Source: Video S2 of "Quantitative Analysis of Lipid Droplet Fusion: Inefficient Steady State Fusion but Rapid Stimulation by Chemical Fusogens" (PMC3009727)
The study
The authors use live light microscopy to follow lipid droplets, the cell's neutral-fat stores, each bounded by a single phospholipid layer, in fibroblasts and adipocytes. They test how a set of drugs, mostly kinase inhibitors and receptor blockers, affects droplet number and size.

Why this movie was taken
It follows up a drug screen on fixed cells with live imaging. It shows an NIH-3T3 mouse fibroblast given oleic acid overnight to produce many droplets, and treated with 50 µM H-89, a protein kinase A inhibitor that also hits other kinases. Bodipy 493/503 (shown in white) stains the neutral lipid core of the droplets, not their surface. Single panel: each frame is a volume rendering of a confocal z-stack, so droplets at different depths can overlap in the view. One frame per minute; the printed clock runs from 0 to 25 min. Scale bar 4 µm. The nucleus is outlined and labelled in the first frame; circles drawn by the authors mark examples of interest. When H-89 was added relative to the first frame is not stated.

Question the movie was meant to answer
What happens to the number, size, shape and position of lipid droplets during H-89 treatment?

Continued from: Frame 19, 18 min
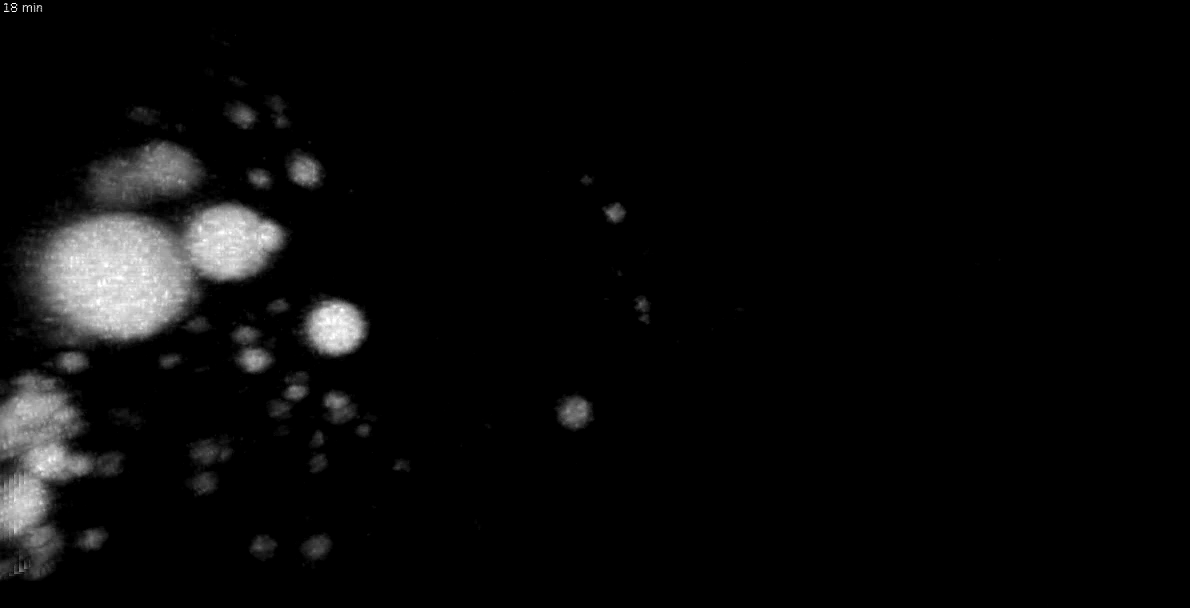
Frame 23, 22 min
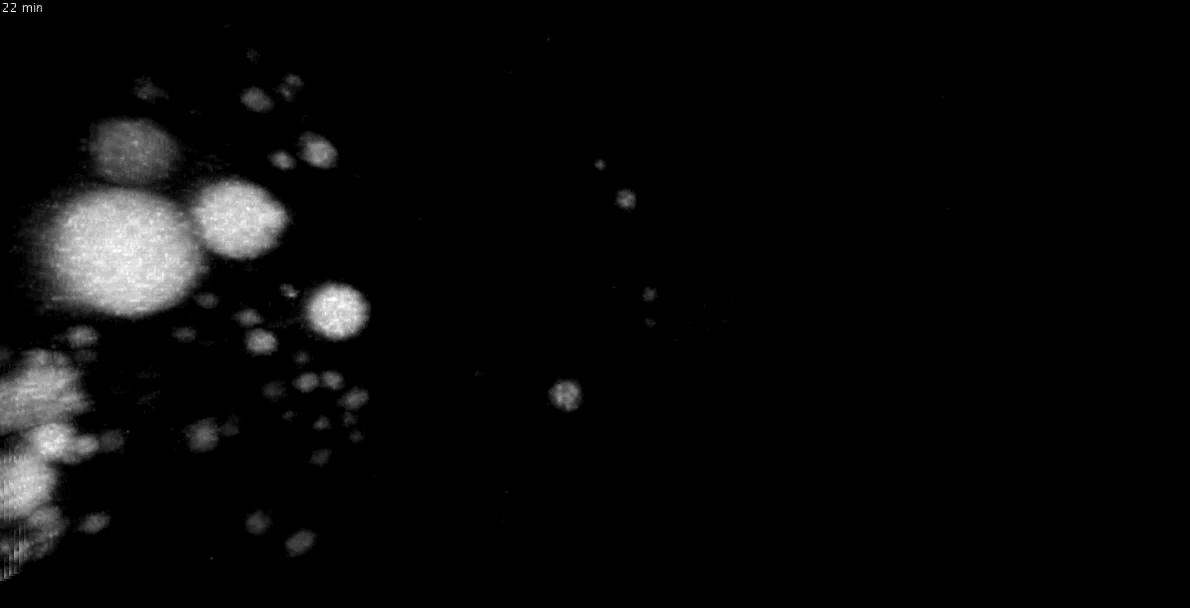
The fibroblast fuses two more stored droplets, the faint one and its brighter neighbour lying just above the largest droplet. These are not the outer faint pair of the early minutes, which has faded from view. The two have been in contact since about 3 min and keep separate lobes, each about 1.6 µm tall, through 21 min. By 22 min one rounded body about 2.1 µm tall replaces them. Pooling two 1.6 µm oil cores predicts about 2.0 µm, and its brightness lies between theirs, so true joining fits far better than one lobe rolling behind the other. It is the same long wait and abrupt merger seen in the trio and chain.

Farther below, the two submicron droplets that met and parted earlier become one by 19 min and remain so, a possible small merger, although one may lie behind the other.

On the chain's product, the side lobe sinks into the outline but leaves a blunt tip for minutes. Joined oil should round up quickly, so it has more likely rolled over the larger droplet. The largest droplet and the trio's product do not grow. Other small droplets stay separate, so fusion remains selective.

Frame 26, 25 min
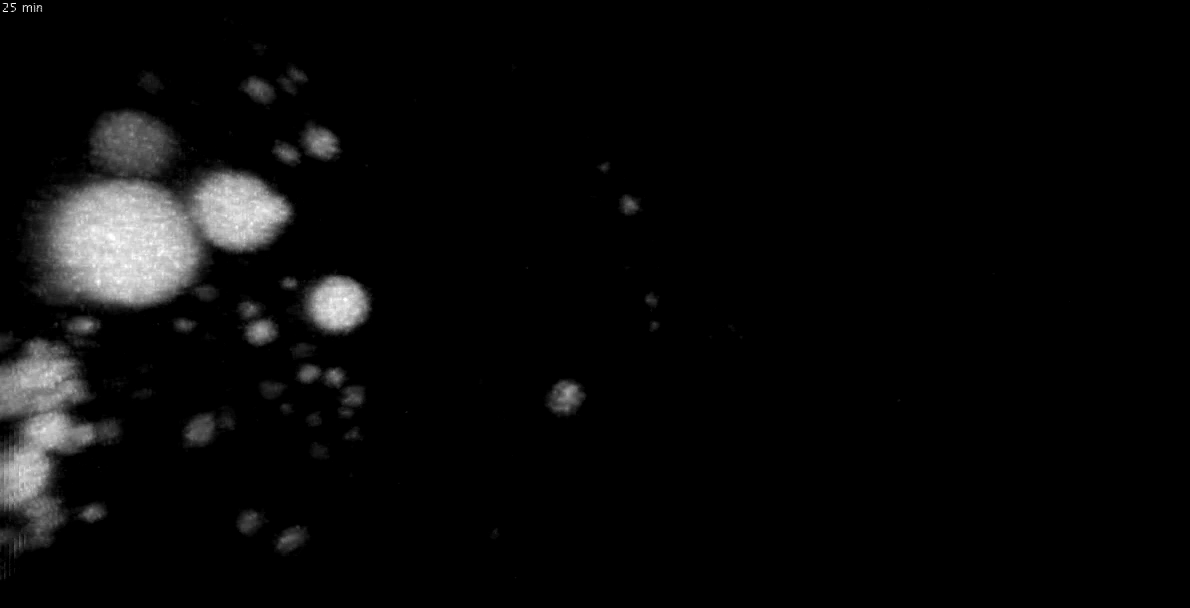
The fibroblast's newest fusion has held, and no convincing new one follows. The body formed above the largest droplet stays single through 25 min, steady at about 2.1–2.2 µm tall, without the notch returning. Three more minutes at the size expected from the two donors make true joining of the oil cores well supported. Its slightly broad outline does not argue against that, because other droplets at this edge of the field look similarly broad.

The trio's product remains round near 1.8 µm, while the chain's product keeps its blunt tip. Surface tension should have erased that tip within seconds in a single oil body, so a separate small droplet probably still sits there. The largest droplet touches or nearly touches both large neighbours without absorbing either, and two small droplets below touch or nearly touch at 24 min, then part.

Over the movie, the cell pools fat into fewer, larger droplets through sporadic fusion, with no clear shrinkage from lipolysis. H-89 may favour pore formation by altering coats or monolayers, but without an untreated cell here, neither its role nor PKA's can be assigned.

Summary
This fibroblast stores its oleic acid load as triglyceride in droplets, whose monolayers and coats normally keep touching oil cores apart. Over 25 min it pools that fat into fewer, larger bodies by sporadic fusion. In the first minute resolvable droplets in the outer cluster fall by about a quarter, at nearly constant Bodipy signal, and a 2.3 µm sphere appears. From 3 to 12 min neighbours mostly roll and pivot in contact, and several apparent mergers reverse. Between 13 and 14 min the trio beside the nucleus becomes one 1.8 µm droplet, and two chain droplets become one about 2.6 µm tall. By 22 min two 1.6 µm droplets above the largest one become a single body 2.1 µm tall. All three products last to 25 min.

The products match the donors' pooled oil, as expected when a pore opens and surface tension reshapes the joined cores. The largest droplet gains about 14% in height, all before 14 min. Its 36% gain in width is mostly an imaging effect, since droplets near that edge of the field all look wide.

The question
The movie answers partly. Number falls and size rises by fusion, and outlines become rounder, clearest in the circled groups. Lasting pointed outlines more likely reflect an attached small droplet. Droplets in contact roll around each other, the perinuclear group turns clockwise, and a few outliers move unequally. I saw no clear lipolytic shrinkage.

A whole-cell count is impossible, because droplets leave the imaged depth and much of the outer cluster leaves the field (compare 0, 8 and 14 min). In the study's Video S1, an oleic acid-loaded embryonic fibroblast with no drug listed, a touching group of five droplets stays five for about 29 min. In Video S3, H-89-treated adipocytes fuse droplets extensively. Together these make a drug effect plausible. S1 is a different cell, however, and the addition time here is unknown, so the movie cannot prove it or assign it to PKA.

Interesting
1. Touching droplets wait minutes, then merge within one frame. A rare pore-opening step probably limits fusion, as in protein-free droplets, where cone-shaped lipids lower the barrier (PMC12692553). I am fairly confident of the pattern in three groups. In Video S6, with another drug, a perilipin coat still surrounds the merged droplets, so complete coat loss may not be needed. Faster imaging with labelled coat proteins and altered phospholipid composition, with and without H-89, would test this.

2. Before fusing, the two large chain droplets each gain roughly 8% in height while the largest gains 14%, without a visible donor. They might share slow lipid transfer, or depth and blur may enlarge them all. The faint 4 µm droplet behind the largest fades away by about 11 min, probably by leaving the imaged depth, since its oil would have added far more. Confidence is low. Deconvolved volumes and bleaching of one droplet in a touching pair, using a fluorescent lipid, could separate these.

3. A droplet across the nucleus comes closer to the trio, from about 12 to 9 µm, while another outlier keeps its distance from the largest droplet. The cell may be contracting or rounding, which could also carry droplets out of depth and press them together. The adipocytes of Video S3 also draw in their edges as fusion spreads. Confidence is moderate for the motion, low for the cause. Membrane, nuclear and microtubule labels, plus nocodazole or a myosin inhibitor, would test it.

